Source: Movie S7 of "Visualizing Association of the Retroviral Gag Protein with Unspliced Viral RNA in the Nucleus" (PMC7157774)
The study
The authors image the retroviral structural protein Gag and the viral RNA in cultured quail fibroblasts (QT6) to study where in the cell the two associate.

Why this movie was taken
It follows unspliced viral RNA only. Live QT6 cells were transfected with a provirus encoding Gag-CFP and carrying 24 MS2 stem-loops in the intronic region, a YFP-tagged MS2 coat protein that labels this RNA, untagged wild-type Gag, and Sun1-mCherry, a marker of the inner nuclear envelope. Blue is Sun1-mCherry; the thin gray line outlines the nucleus. White spheres are spots made by software (Imaris) from a channel of overlapping Gag and RNA signal; the Gag and RNA signals themselves are in Movie S6. A white circle marks the region of interest. Single panel, confocal, about 2 s per frame; four time points cut from about 25 min. The caption calls them 0 to 6 s; the printed clock runs from 47.7 to 54.0 s. Scale bar 2 µm.

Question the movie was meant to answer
Where are the overlap spots relative to the nuclear outline, and does their position change over these few seconds, especially in the circled region?

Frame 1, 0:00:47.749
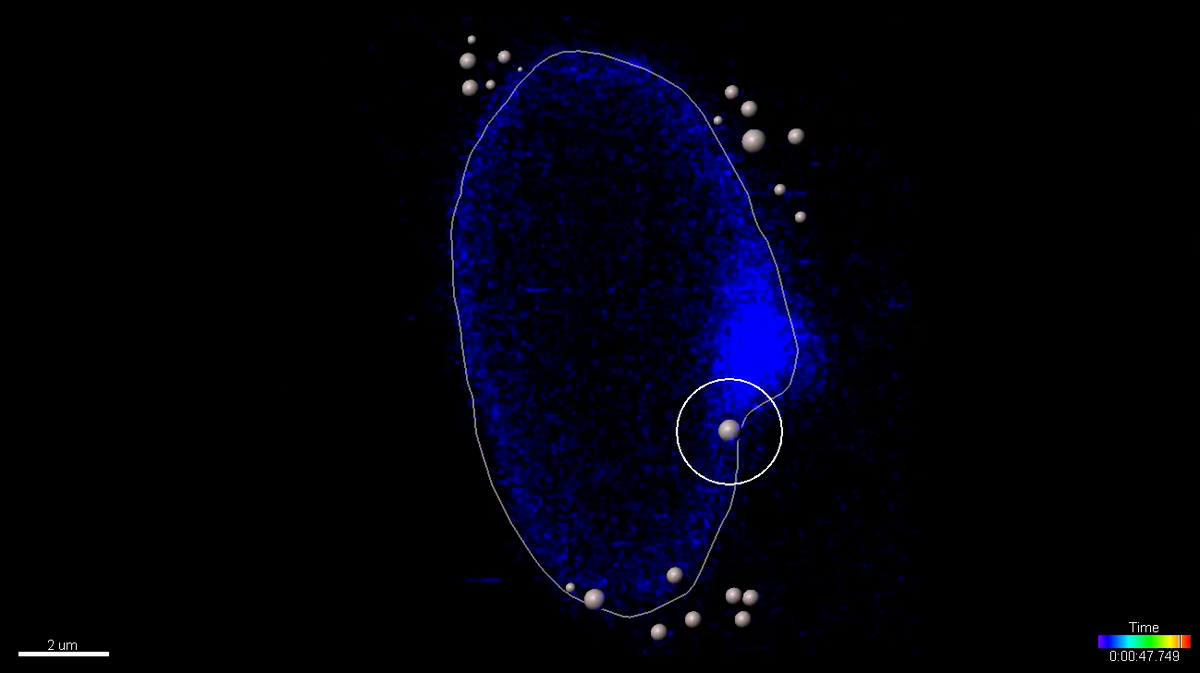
Rous sarcoma virus Gag must pick out unspliced viral RNA, the genome it packages, from a cell full of other RNAs. Other work shows that Gag enters the nucleus through import signals in its matrix and nucleocapsid domains and leaves through the CRM1 export pathway (PMC3856414), so it could meet the RNA near transcription sites and accompany it out through nuclear pores. This experiment asks where Gag and RNA coincide relative to the envelope, and whether such a complex changes position within seconds. Each sphere marks overlapping Gag and RNA signal, which suggests a ribonucleoprotein complex but, at confocal resolution, does not prove binding.

At this moment most overlap spots lie outside the nucleus, in the cytoplasm near its two ends and along one flank. Their closeness to the nucleus is not biology: the software places spheres only in a zone around it, although Gag and RNA overlap extends further into the cytoplasm. The opposite flank lies at the RNA-poor margin of the cell. A few spots sit on or just inside the envelope at the lower end. The circled complex lies about 0.2 µm inside the outline, where the envelope folds inward, and here the companion movie shows a compact Gag focus with RNA on it. That fits a complex at the nuclear periphery, perhaps near a pore, though pores are not labelled. Sun1 lines the nuclear rim and is concentrated beside this fold, probably as a membrane fold or excess tagged protein. One frame cannot show whether the complex is arriving, leaving or tethered.

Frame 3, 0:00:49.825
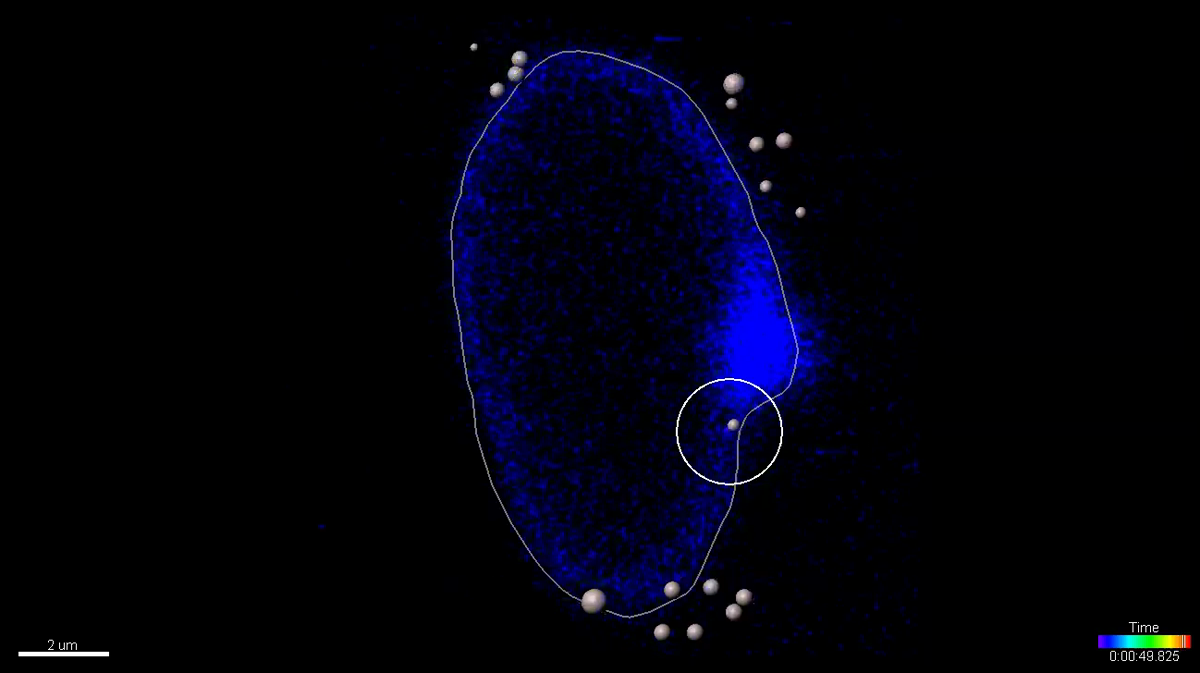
The circled Gag-RNA complex stays on the nuclear side of the envelope. Its overlap sphere shifts by about 0.15 µm toward the fold in about 2 s, but the Gag focus beneath it, seen in the companion movie, moves less than 0.1 µm, so most of this step is probably uncertainty in locating the overlap. Such restrained motion suits a complex held at the periphery, perhaps by chromatin, the lamina or a pore, but two positions cannot separate tethering from slow diffusion. Its sphere is smaller because the RNA signal at the focus falls by about a fifth while Gag hardly dims. Drift out of focus should dim both, so fewer tagged RNAs at the focus, a change in their arrangement, or noise in a faint signal is more likely.

At the lower end, one complex stays on the envelope, while another just inside it now lies about 0.3 µm closer to the boundary. Outside, the cytoplasmic spots rearrange by a few tenths of a micrometre or more, and fewer are detected at the upper end, where some now lie against the envelope. Probably complexes jostle and drift through focus within a diffuse Gag and RNA haze, and individual identities are uncertain. No complex clearly crosses the envelope.

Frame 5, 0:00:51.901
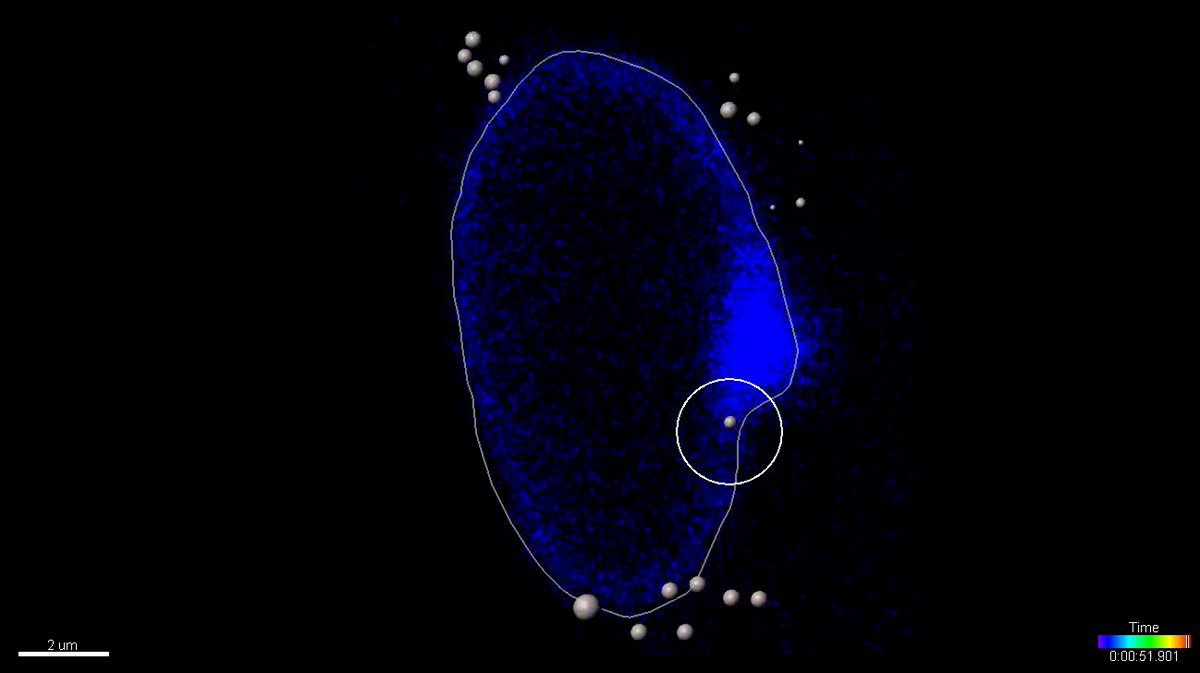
The circled Gag-RNA complex is still just inside the envelope. Its overlap sphere steps back from the fold by about 0.1 µm, but the Gag focus in the companion movie shifts about 0.1 µm the other way, toward the envelope. The backward step therefore comes from where the faint RNA overlaps the focus, not from retreat of Gag. Both changes are below the resolution of the microscope, so the complex is best read as staying at one peripheral site, or creeping outward. At the nuclear face of the pore in HeLa cells, mRNPs diffuse at about 0.16 µm²/s (PMC4159864), enough to cover roughly 1 µm in 2 s if unhindered, so this one is probably confined by chromatin, the lamina or a pore. Its sphere is still about as small as before, so some overlap persists.

At the lower end, the complex just inside the rim barely moves. Another, previously just outside, now coincides with the outline, probably after a 0.3 µm move; it may be docking at the cytoplasmic face or lying above or below the rim, and entry is not shown. Beyond the envelope, overlap spots rearrange more widely, with more detected near the upper end and two very small ones along the flank, consistent with looser cytoplasmic motion and drift through focus.

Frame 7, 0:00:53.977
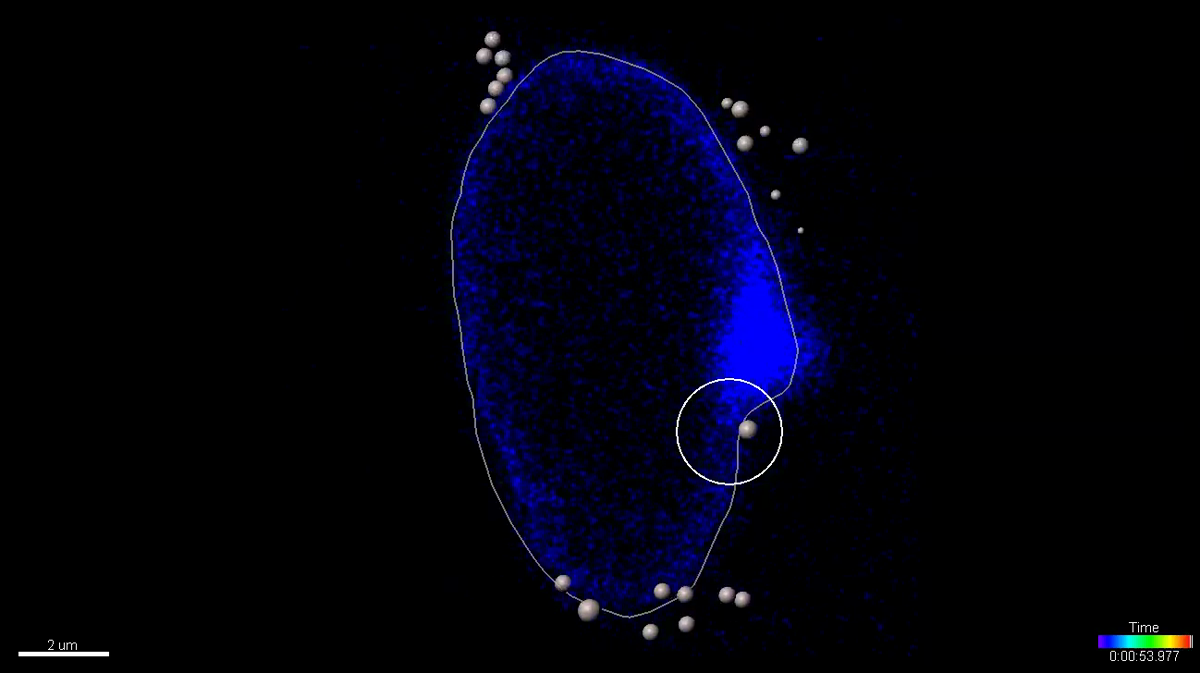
The circled Gag-RNA complex now appears to straddle the envelope, as expected if it is being exported. Its overlap sphere jumps about 0.4 µm outward in 2 s, and its centre lies about 0.1 µm beyond the outline at the fold, with its inner edge still touching the line. The companion movie shows that the whole complex has not jumped. The brighter part of the Gag focus remains at the inner edge, having shifted by less than 0.1 µm, while a second patch of Gag has appeared just outside, joined to it across the outline. RNA falls by about a third on the nuclear side and rises by about a quarter outside, which is why the strongest overlap switches sides. This fits a complex caught part-way out, with its RNA-rich part leading, but a cytoplasmic Gag-RNA complex arriving beside a nuclear Gag focus would look the same. In other cells, mRNPs pass through pores in under a tenth of a second to several seconds (PMC4159864), so passage could be under way or fit between frames. The fixed outline and motion in depth add uncertainty, and CRM1 use is untested here. The larger sphere shows that overlap is still strong where it is now detected.

At the lower end, complexes stay at the rim, and one more is detected about 0.2 µm from where a small one sat at the first time point, so it may be the same complex back in focus. Cytoplasmic spots keep rearranging, with no other clear crossing.

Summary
Rous sarcoma virus Gag must select unspliced viral RNA for packaging. Other work shows that Gag enters the nucleus and leaves by CRM1 (PMC3856414), so it could bind this RNA inside and accompany it through a pore. Here each sphere marks overlapping Gag and RNA signal, a probable ribonucleoprotein complex, and Sun1 marks the inner nuclear envelope. From 47.7 to 51.9 s, the circled complex stays just inside the envelope, beside a fold next to concentrated Sun1. Its sphere shifts only 0.1 to 0.2 µm per frame and the Gag focus beneath it, seen in the companion movie, about 0.1 µm or less, as expected for a complex held at the periphery. By 54.0 s the sphere has jumped about 0.4 µm outward, to about 0.1 µm beyond the outline. The underlying Gag does not jump: it stretches across the outline, brighter inside, with a new patch outside where RNA has risen. The complex therefore appears to straddle the envelope, consistent with export in progress. Meanwhile, most other overlap spots lie in the nearby cytoplasm and rearrange between frames, while a few remain at the rim of the lower end.

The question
Most overlap spots lie outside the nuclear outline, near both ends and the upper part of one flank; a few sit on or just inside the envelope, and none is seen deep in the nucleus. Spots were placed only in a zone around the nucleus, so their closeness to it and their share of all cytoplasmic overlap cannot be judged. Positions do change within seconds. The circled spot is inside at 47.7, 49.8 and 51.9 s and centred just outside at 54.0 s. The movie answers the question clearly for the position of the spot, but only partly for export. The decisive evidence is the last pair of frames, read with the companion movie: Gag bridges the outline and RNA shifts outward, but much of the Gag stays inside and no frame follows. In a stable cell line, a Gag-RNA complex filmed for longer crossed the nuclear edge several times before staying together in the cytoplasm (PMC12421996), so export is plausible. Depth motion, outline error or a second complex arriving from the cytoplasm remains possible.

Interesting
1. When the circled overlap first shrinks, RNA signal falls by about a fifth while Gag hardly changes, and at the last step RNA leads Gag outward. The RNA-rich part may pass first, or the RNA may be exchanging on a more stable Gag focus. Low confidence, since the RNA signal is faint; faster three-dimensional imaging of both channels with a labelled pore protein would test it.

2. The largest rim complex at the lower end moves only about 0.3 µm over the clip. It looks anchored at the envelope, but in the companion movie it lies in a Gag-rich band at the edge of the cell, where RNA disappears within about 0.7 µm of the nucleus. It could instead be Gag-RNA at the nearby plasma membrane, where Gag assembles. Moderate confidence in persistence, low in its site; a membrane label and pore label would separate the two.

3. The apparent crossing occurs beside concentrated Sun1. In mammalian cells SUN1 binds the pore protein Nup153 and helps mRNA export through NXF1 (PMC5567243). NXF1 also exports Rous sarcoma virus RNA through its direct repeats, apparently without Gag, whereas Gag leaves by CRM1 (PMC3856414). A favoured exit site is therefore possible but need not serve Gag-bound RNA, and overexpression or chance is equally plausible. Very low confidence from one event; map many crossings against endogenous Sun1 and pores, then inhibit CRM1 or deplete Sun1 or NXF1.

